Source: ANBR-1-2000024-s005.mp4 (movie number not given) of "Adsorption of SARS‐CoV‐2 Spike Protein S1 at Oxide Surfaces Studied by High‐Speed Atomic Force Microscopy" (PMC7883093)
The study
The authors use high-speed atomic force microscopy in liquid to follow purified recombinant spike subunit S1 on two single-crystal oxides, Al2O3(0001) and TiO2(100), models for the native oxides of aluminium- and titanium-based objects, in three electrolytes. There are no cells or whole virions.

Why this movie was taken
It is one surface and electrolyte combination. The label reads 5 µg/ml S1 in 10 mM Tris, 15 mM NaCl and 30 mM KCl, pH 7.5, on TiO2(100). The text gives pH 7.0 for this saliva-like electrolyte, so the pH is uncertain. Single panel, 1 × 1 µm scan; colour shows surface height (brighter is higher), with no fluorescent marker. The 0 s image is the clean substrate before protein; the first protein scan starts 120 s after injection, then 51.2 s per scan. The colour scale may change after 0 s. Printed clock 0 to 2252 s; scale bar 200 nm.

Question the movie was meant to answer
How does the TiO2 surface change over time, if at all, once S1 is added in this electrolyte?

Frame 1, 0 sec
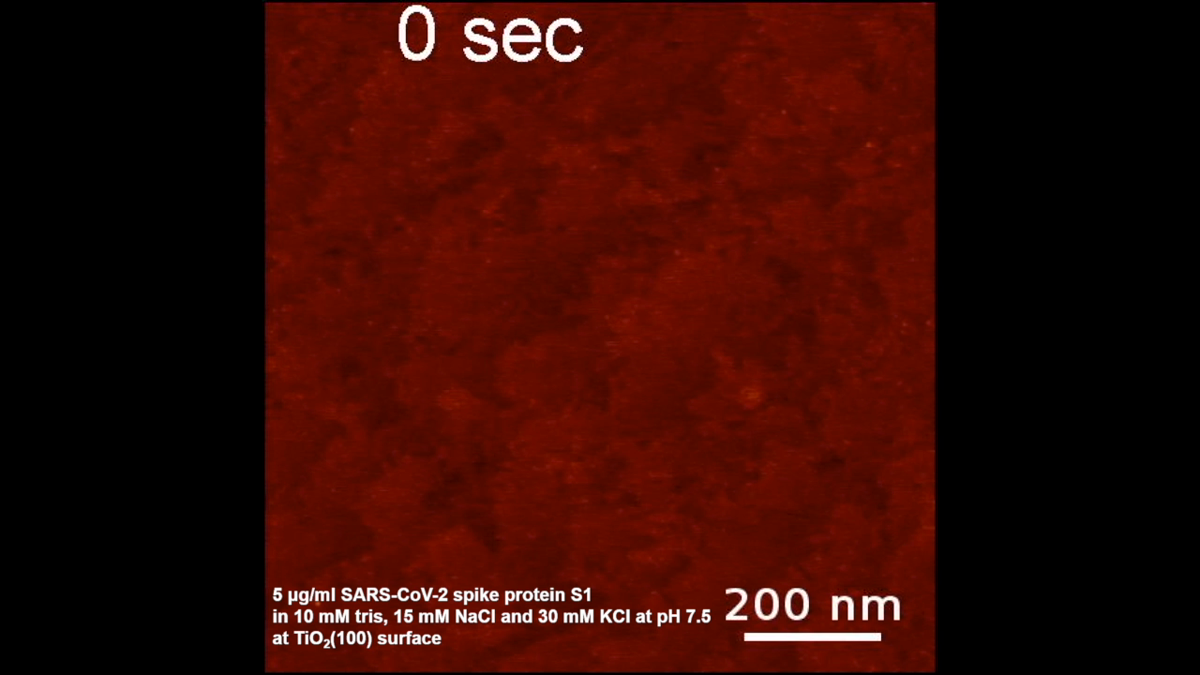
The system is a viral protein meeting a mineral surface. S1 is the receptor-binding half of the SARS-CoV-2 spike, a glycoprotein carrying the N-terminal domain and the ACE2-binding domain. On a virion it forms the outer part of the trimer, so it would be among the first parts to touch a contaminated object. Here it is alone, free in a saliva-like salt solution over TiO2(100).

S1 should reach the oxide by diffusion, then stick or leave depending on charge, hydration, van der Waals contact and any unfolding. A structure-based calculation puts the isoelectric point of S1 near 9 (PMC10889838), although whole spike trimers were placed nearer 7.3 (PMC10460073), while TiO2 is usually mildly negative near pH 7. Attraction is therefore plausible but probably modest, since roughly 50 mM salt confines electrostatics to about a nanometre. The experiment asks whether molecules accumulate, and whether they stay single, cluster or form a film.

At this moment no S1 is present. The oxide is nearly flat, with faint, patchy undulations and a few slightly raised spots, the clearest about 30 nm wide. These are substrate roughness or residue, not protein, and form the baseline against which adsorption must be judged. Because the height scale may change after this image, new discrete particles will be better evidence than overall brightness.

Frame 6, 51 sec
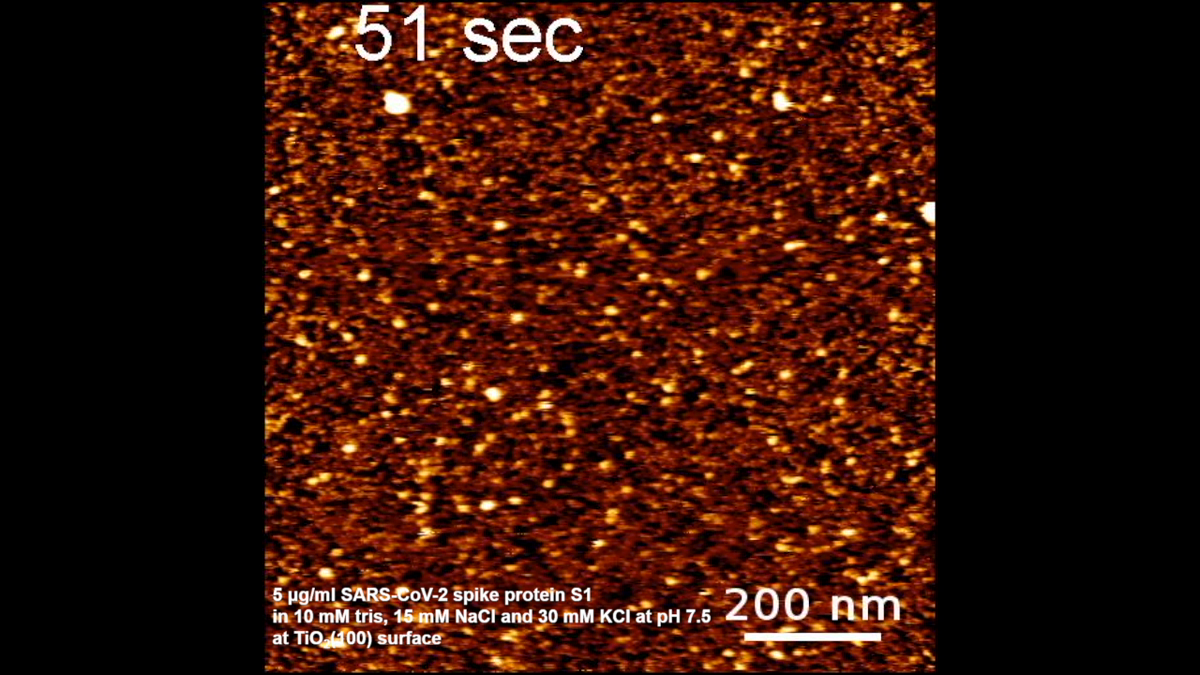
S1 has apparently adsorbed to the oxide quickly and densely. The clean surface's broad, faint patches have given way to closely packed grains, many roughly 10–20 nm wide, with dark gaps between them. A stretched height scale could exaggerate the relief, but would not by itself turn those patches into this texture.

The printed clock probably omits the wait after injection, so S1 has had at least two minutes to bind. At 5 µg/ml, I estimate that diffusion could deliver a few thousand molecules per square micrometre in that time. About two thousand separate grains per square micrometre can be resolved here, so the density is reachable only if a large share of the arriving molecules stick. That argues for efficient capture, but the scan does not show whether charge, hydration or other short-range contacts do the holding.

The small grains may be single S1 molecules or small groups, broadened by the tip. The few much taller particles, up to about 40 nm wide, are probably aggregates, though contaminants are possible. Coverage looks scattered and incomplete; one scan cannot show whether molecules move, desorb or cluster after landing.

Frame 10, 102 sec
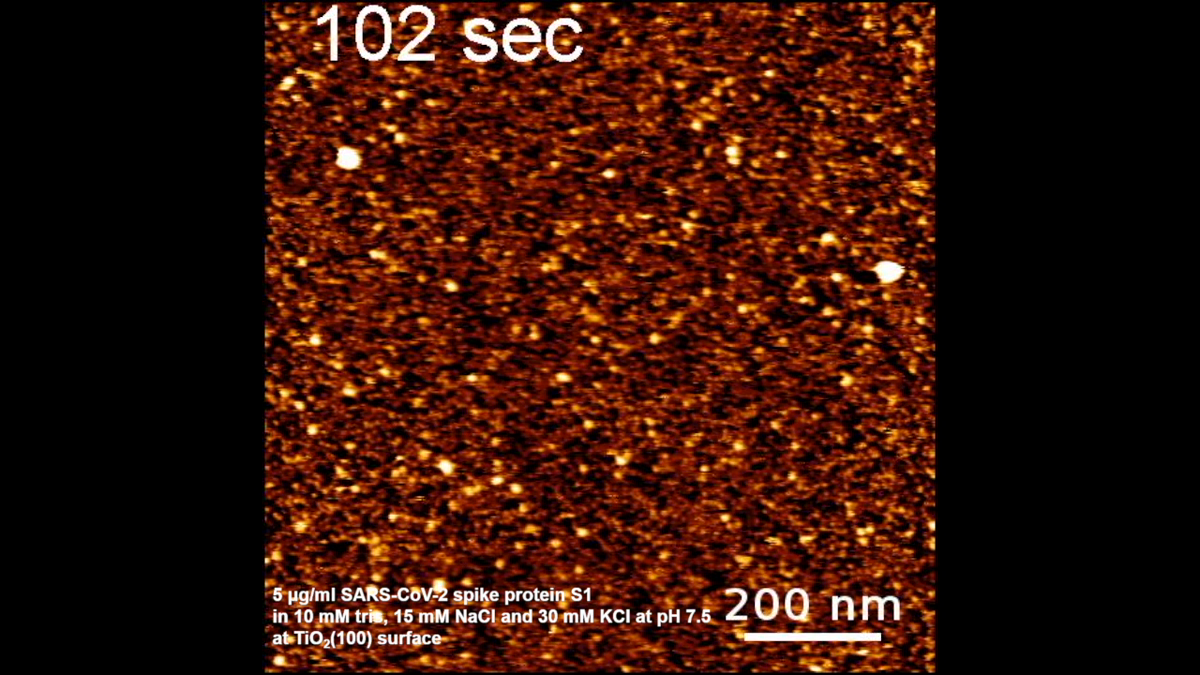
The adsorbed material is holding its place on the oxide rather than diffusing. Most of the taller particles at 51 s reappear with nearly the same neighbours, although the whole pattern has shifted by roughly 120 nm. Such a shared shift is drift of the scanned area, not protein migration. The large particle now fully in view near one edge was already there, cut off by the border, so it is not a new arrival.

Attachment lasting a full scan suggests multiple contacts with TiO2, probably short-range or hydration-mediated as well as electrostatic. One of the taller particles now looks two-lobed, perhaps two touching units that were poorly resolved before. A few smaller ones look weaker, but tip contact could explain that as easily as desorption.

Grain density has not clearly risen. Fast early binding may be slowing as sites fill, but two scans cannot establish a plateau. Once the drift is allowed for, the fine grains between the tall particles also repeat much of their pattern, so many of them are attached too, even where single ones are hard to follow.

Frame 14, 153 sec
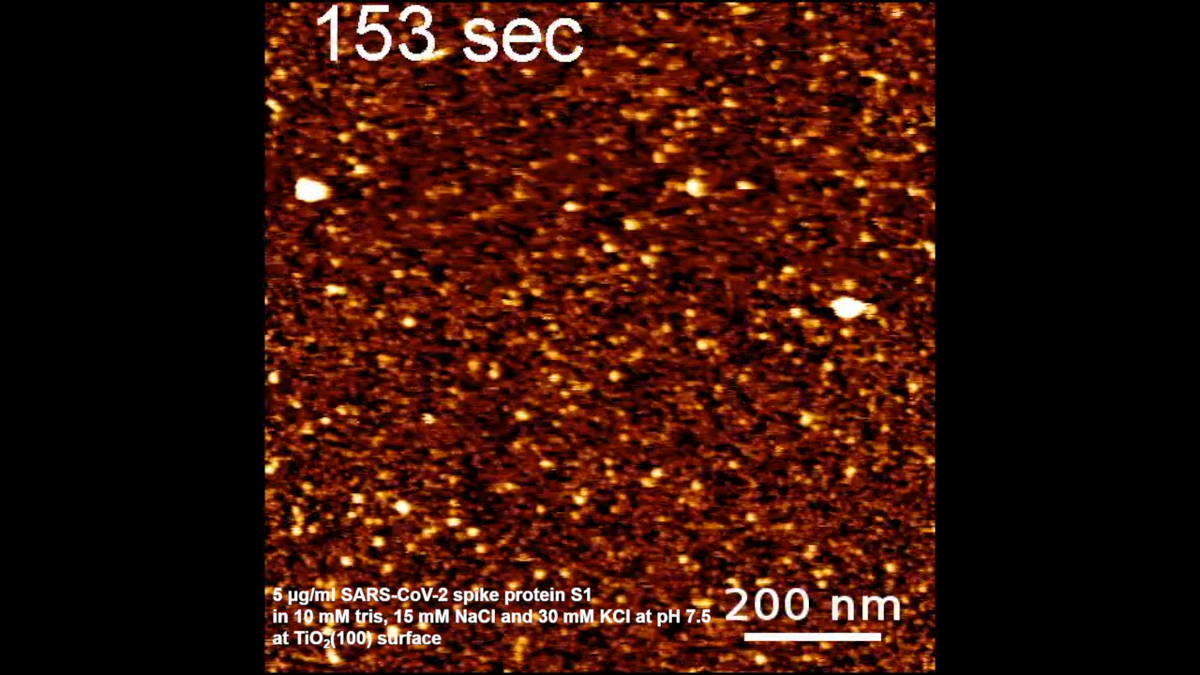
The larger adsorbates remain firmly attached. Both largest particles and many mid-sized ones keep their spacing after another shared drift, of roughly 80 nm. Two scans of persistence now argue for strong, probably multi-point binding to TiO2 at these sites, not rapid exchange with solution.

The fine layer looks smoother in a broad band across the upper half, while grains elsewhere remain distinct. Because taller particles survive in the band, it is more likely lost detail, from video compression or poor tip tracking, than S1 desorbing. Its apparent bareness therefore says little about coverage.

The two-lobed particle lies in this band and now looks like one rounded unit with a faint tail. Its lobes may simply be unresolved, so neither a dimer nor fusion is established. The largest particle has lengthened along the scan direction, from about 38 to 48 nm, with small grains now close against one end; a neighbour may be joining it. One previously faint, streaky spot nearby is now clearly raised; added S1 could explain it, but so could altered tip contact. Overall accumulation is not evident.

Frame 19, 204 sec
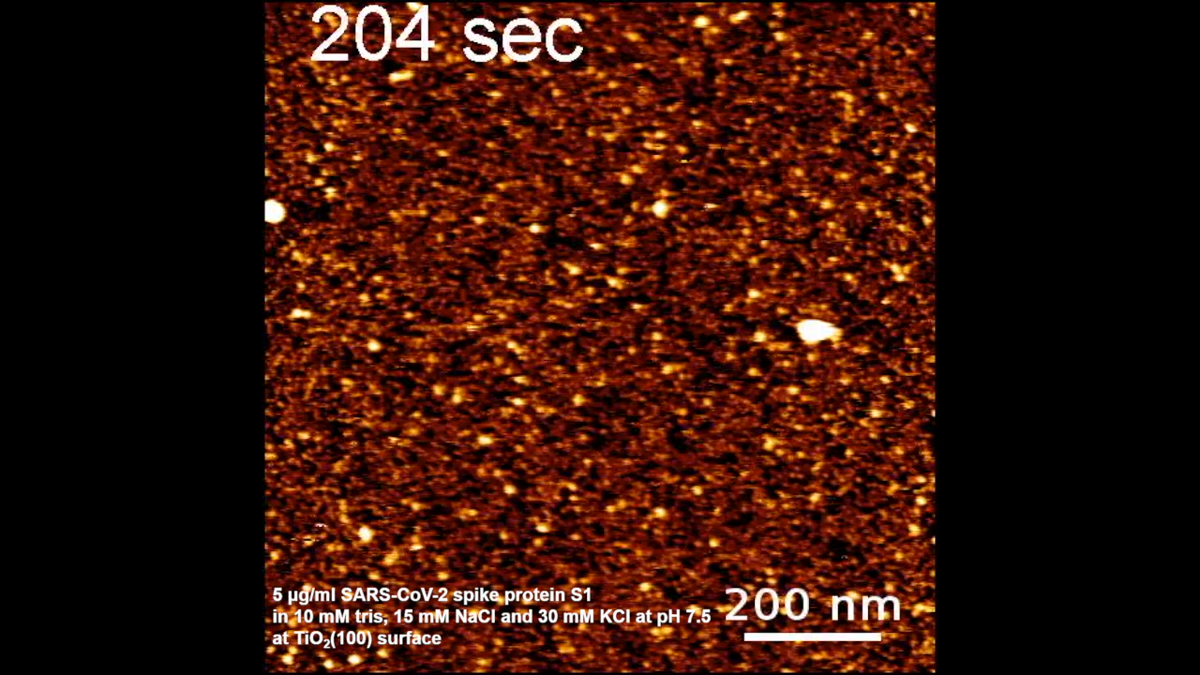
The adsorbed layer is persisting, and its fine grains are visible again across the upper half, where they had looked smooth at 153 s. This recovery within one scan fits returning image detail better than desorption followed by rapid rebinding; the video apparently stores a fresh full picture at this scan. The larger particles and many mid-sized ones again keep their relative spacing after a shared drift of just over 60 nm, so they remain anchored to the oxide.

Not all protein appears equally secure. One small grain has become broken streaks along the scan direction, probably a weakly attached molecule or cluster disturbed by the tip. The spot I suggested might have gained S1 at 153 s is again faint and streaky, so that change was probably altered tip contact or transient attachment, not stable growth.

The largest aggregate is longer again, now nearly 60 nm while its width has hardly changed, and its small neighbour is no longer separate. S1 could have joined it, but tip broadening could merge them too. Overall coverage shows no clear increase.

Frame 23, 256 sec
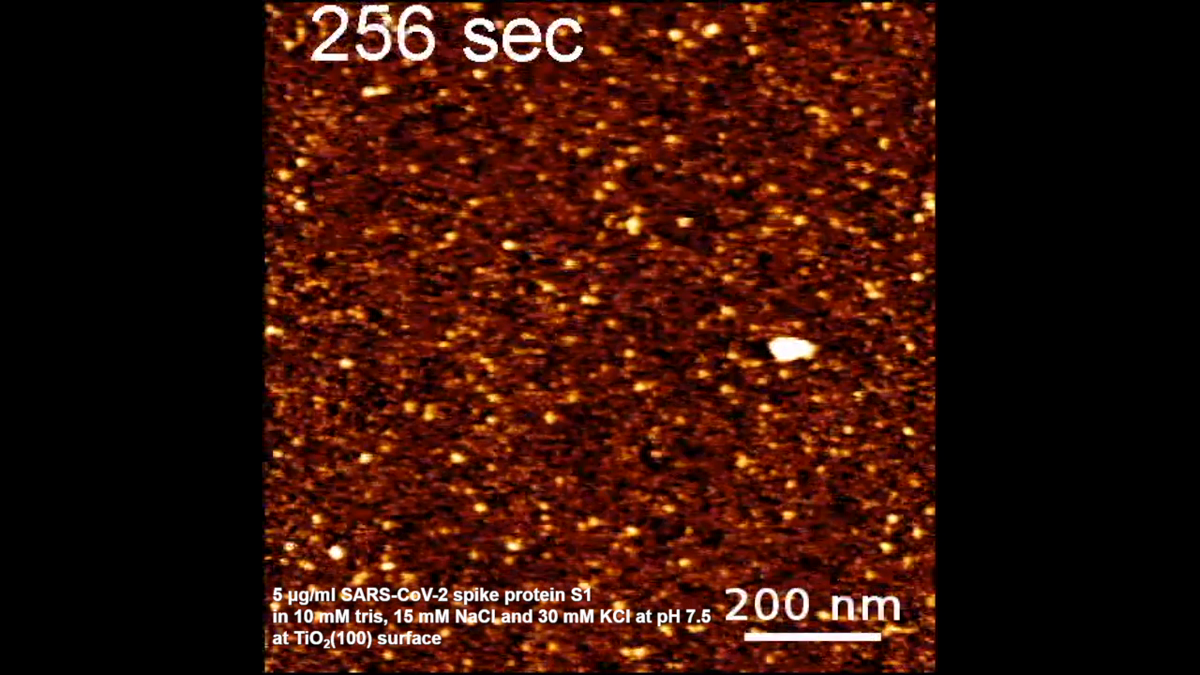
The S1 layer remains anchored, with little net change. Mid-sized particles, a hook-shaped cluster and the largest aggregate keep their arrangement after a shared drift of about 45 nm. The other large particle has drifted out of view at the edge, so its absence is not desorption.

The largest aggregate is still elongated, so its longer outline has lasted two scans, consistent with a joined neighbour but still not excluding tip broadening. The formerly two-lobed particle looks lower and less compact, perhaps through slight protein loss or rearrangement, though tip force could do the same. Beside it, the spot that was streaky at 204 s is raised again in the same place. This on-off appearance suggests a loosely held molecule or cluster that the tip images intermittently, rather than steady growth.

The fine grains look smoother again, which, given their earlier recovery, probably reflects detail lost between full video pictures more than S1 leaving. One small grain now stands out in a dark gap, possibly newly bound S1, but overall coverage has not clearly increased.

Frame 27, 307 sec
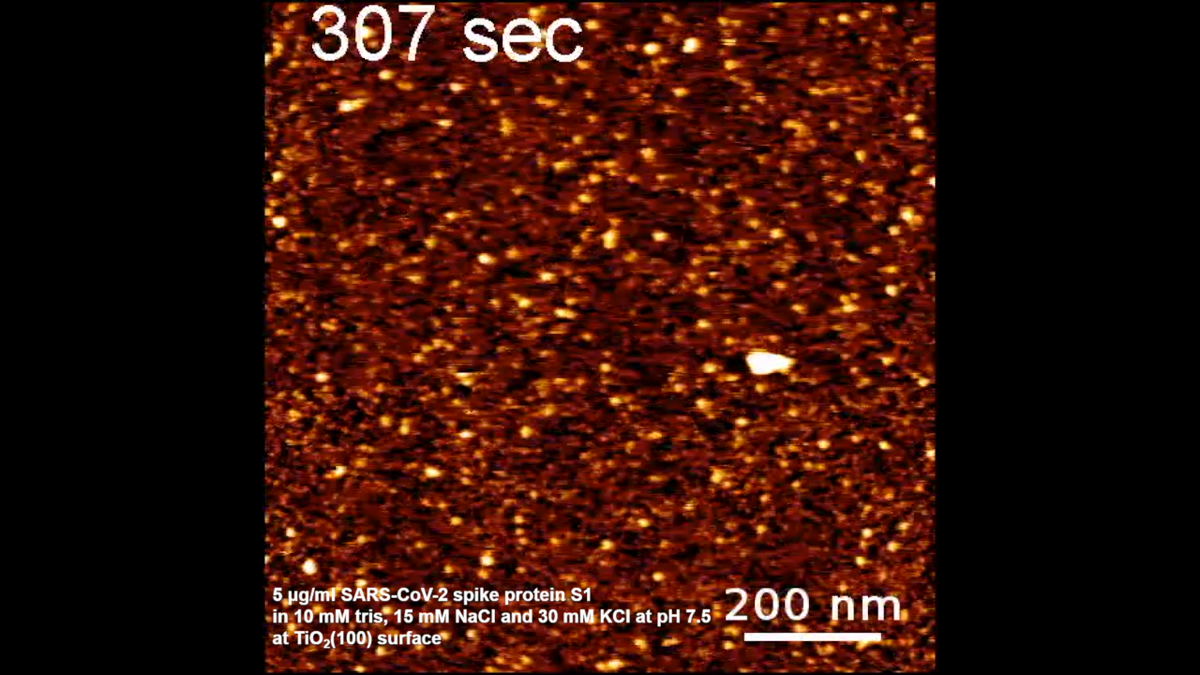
The S1 layer stays anchored to TiO2, and any net change in coverage is too small to see. The largest aggregate, the hook-shaped cluster and many mid-sized particles keep their arrangement after a shared drift of about 40 nm. The aggregate's elongated shape has now lasted three scans, so it looks stable, though whether a neighbour joined it remains unresolved.

Change is confined to small, probably less secure protein. The grain I suggested was newly bound in a dark gap at 256 s is not recognisable now, so it was at best transiently attached. Elsewhere, one grain appears as an abruptly cut, streaked spot, as expected if a molecule or cluster arrived or was nudged by the tip mid-scan. The intermittent spot beside the formerly two-lobed particle stays raised, perhaps more firmly held.

A firmly bound population with a weaker fraction at its margins fits best. The smoother upper half again probably reflects detail lost in the video rather than lost S1.

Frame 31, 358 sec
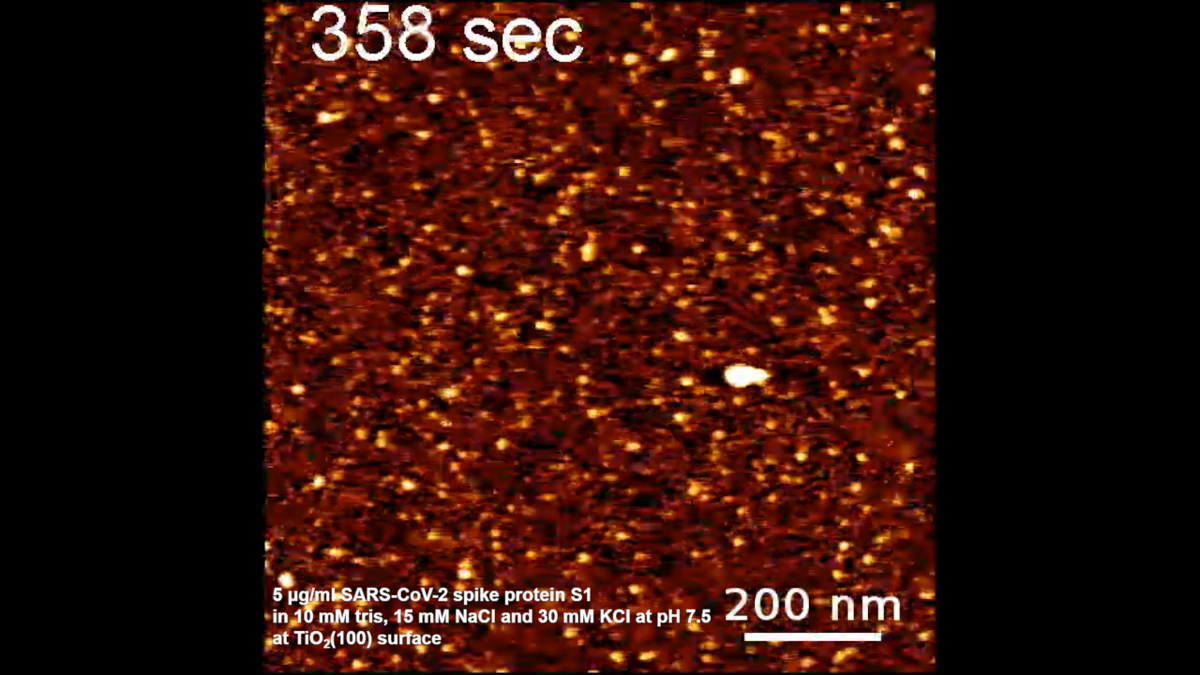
The anchored S1 layer has probably gained one sizeable new particle. A compact, tall particle roughly 25 nm wide now sits where the matching site held only fine grains at 307 s. Its neighbours kept their spacing through the shared drift of nearly 40 nm, so drift did not carry it into view. It is probably an S1 cluster landing from solution, though a contaminant or material moved by the tip is possible, and only its survival in later scans will show firm binding.

The abruptly cut, streaked spot of 307 s is now a rounded grain at nearly the same place, favouring a molecule or cluster that attached or settled there over one that was swept away.

The largest aggregate remains elongated, now with a slight waist, which suggests two touching units without proving it. The softer fine texture partly reflects video compression, so it does not show desorption. Local additions continue, but coverage has not clearly risen.

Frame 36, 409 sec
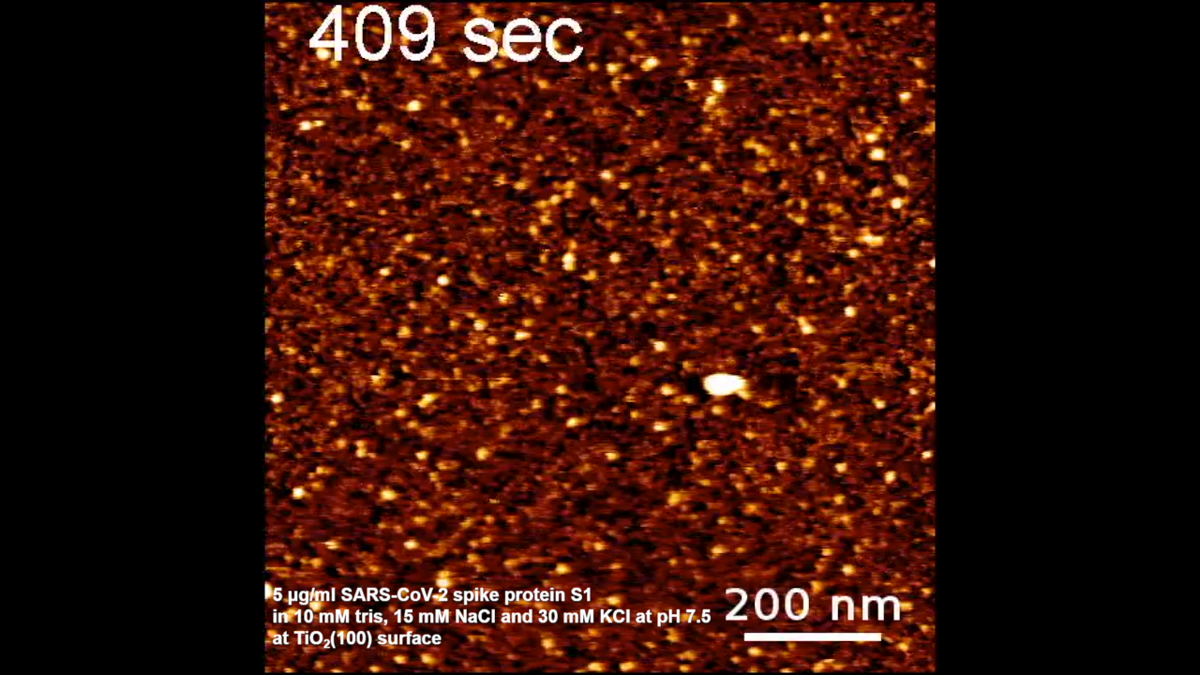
The S1 layer stays anchored, and the particle that appeared at 358 s has survived its first full scan but not unchanged. It sits at the expected site once the shared drift of about 35 nm is allowed for, so it was not merely a passing object. It now looks smaller and less compact, with a second grain trailing beside it where none stood out before. A loosely packed S1 cluster settling or coming apart on the oxide would fit, as would the tip pulling material off it, so firm binding is still unproven.

The largest aggregate has lost its waist and is now a smooth oval with a weak spur on one flank. The smaller unit may have shifted against the larger one, but altered tip contact could also explain this.

Mid-sized particles keep their spacing. The fine grains and dark gaps are crisp again, supporting the view that the earlier softness was not desorption. Coverage shows no clear increase.

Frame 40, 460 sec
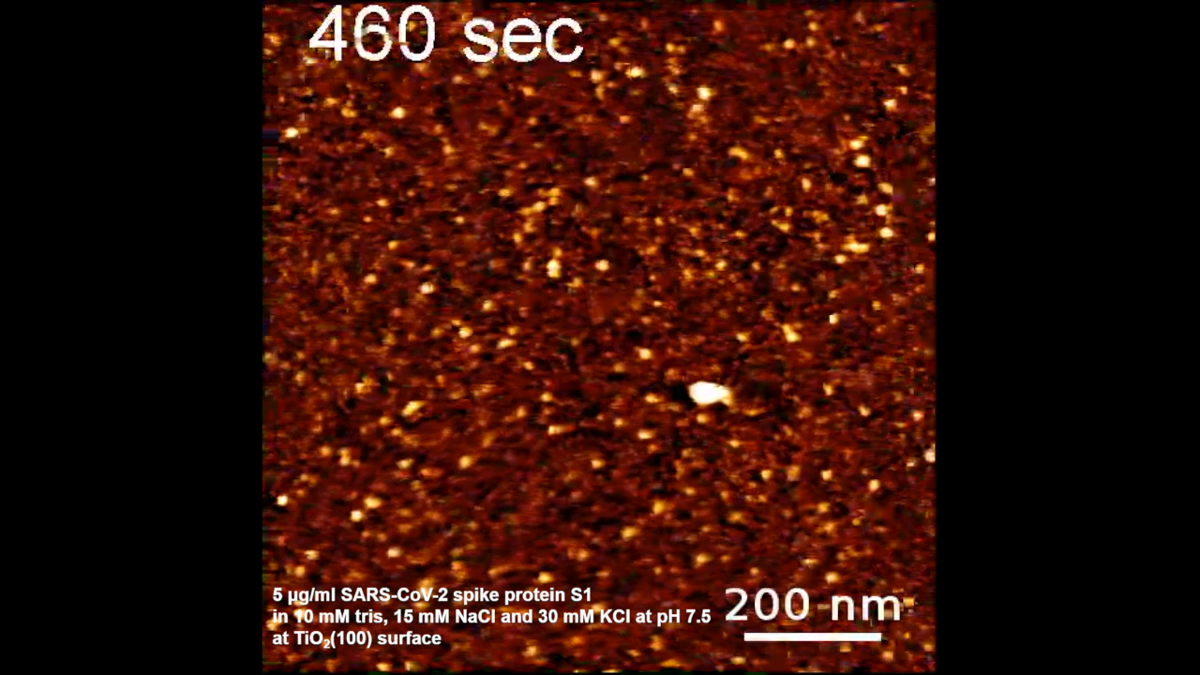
The S1 layer stays anchored, and two compact particles have probably been added. One, roughly 20 nm wide, lies beside a mid-sized particle that was already there. The other extends a short chain of tall particles near the border. No comparable particle stood at either matching site at 409 s, and the neighbours kept their spacing through a shared drift of about 25 nm. S1 clusters landing from solution would explain both. The first lies only about 30 nm from a neighbour that now looks weaker, so material displaced by the tip is also possible. Neither has yet shown that it can last.

One established particle is now cut off sharply on one side, probably through tip disturbance or a tracking error rather than true desorption.

The largest aggregate keeps its spur but has a more angular outline, with no clear growth. The fine grains are softer again, especially in the upper half, as in earlier scans that recovered. Sparse local additions continue without a clear rise in overall coverage.

